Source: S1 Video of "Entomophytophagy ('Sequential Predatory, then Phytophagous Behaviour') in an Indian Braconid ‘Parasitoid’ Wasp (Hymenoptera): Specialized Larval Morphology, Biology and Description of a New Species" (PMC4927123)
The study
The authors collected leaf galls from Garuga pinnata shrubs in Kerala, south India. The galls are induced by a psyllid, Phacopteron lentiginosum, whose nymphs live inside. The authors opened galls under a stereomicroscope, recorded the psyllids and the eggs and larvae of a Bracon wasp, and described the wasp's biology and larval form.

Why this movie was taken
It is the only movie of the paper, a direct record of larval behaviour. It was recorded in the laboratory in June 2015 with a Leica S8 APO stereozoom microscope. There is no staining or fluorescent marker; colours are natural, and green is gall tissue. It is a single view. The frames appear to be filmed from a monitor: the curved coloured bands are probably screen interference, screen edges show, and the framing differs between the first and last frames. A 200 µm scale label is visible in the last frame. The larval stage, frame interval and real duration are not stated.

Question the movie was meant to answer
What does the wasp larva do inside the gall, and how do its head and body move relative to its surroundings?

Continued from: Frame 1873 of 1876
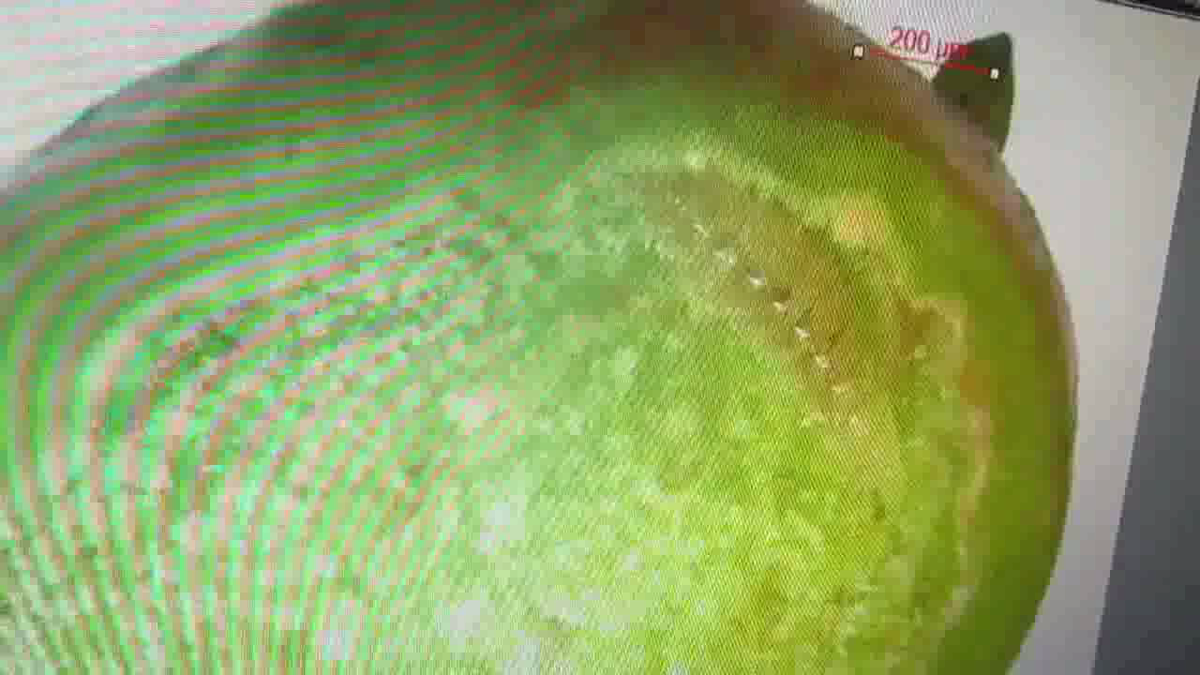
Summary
A *Bracon* larva moves inside an opened, psyllid-induced gall whose green wall encloses it and is potentially food. The larva is legless, so it probably moves by contracting segmental muscles against body fluid while its flanks or rear grip the lining. Real times are unknown, so these are frame numbers.

From 1 to 453 its broader end sweeps widely and leads, while the narrow end holds and is later drawn up, so the broader end is the likelier head. By 577 this end has reached into a recess and swung back. Between 577 and 813 it leads to a pale lump, moving about 280 µm, and the rear follows by about 180 µm. It works beside the lump until after 925. By 1161 it has turned along the chamber's closed end, reached over the speckled lining three times and brought its rear up by about 120 µm. The front swings again by 1189, then the larva pauses. At the closed end, rear-to-head contraction waves pass along it at about 1305–1345, 1513–1553 and 1669–1713, each shifting the trunk marks forward by 35–40 µm. Between waves, and from about 1715 to 1873, it holds still.

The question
The movie answers this partly. It shows movement fairly clearly: the presumed head bends and reaches along the gall lining while the rear holds, and a contraction then brings the rear up (577–813, 925–1161). At the closed end the larva keeps stepping but gains little ground, with holds between (1189–1300, 1360–1510, 1560–1665). The head was assigned from behaviour, not anatomy, so its identity remains probable.

What the larva does with its mouth is not answered. Its presumed head stays at the lump (813–925) and the speckled lining (about 1040–1873), which permits tasting or plant-feeding. However, no mandible stroke, swallowing, identifiable psyllid or tissue loss is visible, so the movie alone cannot show its diet.

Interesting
1. The presumed head repeatedly contacts the gall wall, with no recognisable psyllid there. The larva may eat or taste plant tissue, or be searching for prey; other *Bracon* larvae include a gall-dwelling mite hunter and a seed eater (PMC8810843). The contact is fairly certain; feeding is a guess. Higher-magnification filming of the mandibles, plus gut DNA tests for *Garuga* and psyllid, would separate these. The loose white mass seen early slid about 200 µm without the larva following it, and could be tested for psyllid wax or remains.

2. About eight evenly spaced marks, roughly 45–50 µm apart, follow the trunk and jump forward in turn from rear to head by nearly one spacing. This makes the steps easy to miss in widely spaced frames. They are probably one per segment, perhaps folds or bumps that help grip. I am fairly confident of the spacing and the wave, less so of grip. Electron microscopy and direct, high-speed recording would help.

3. The larva goes on sending waves toward the chamber's closed end, 160–200 frames apart, with almost no advance. It may be searching for a way on, bracing for unseen mouthpart work, favouring wall contact or avoiding the light after opening. The waves are clear; their purpose is not. Dim-red-light filming in intact, windowed and artificial chambers would test this.

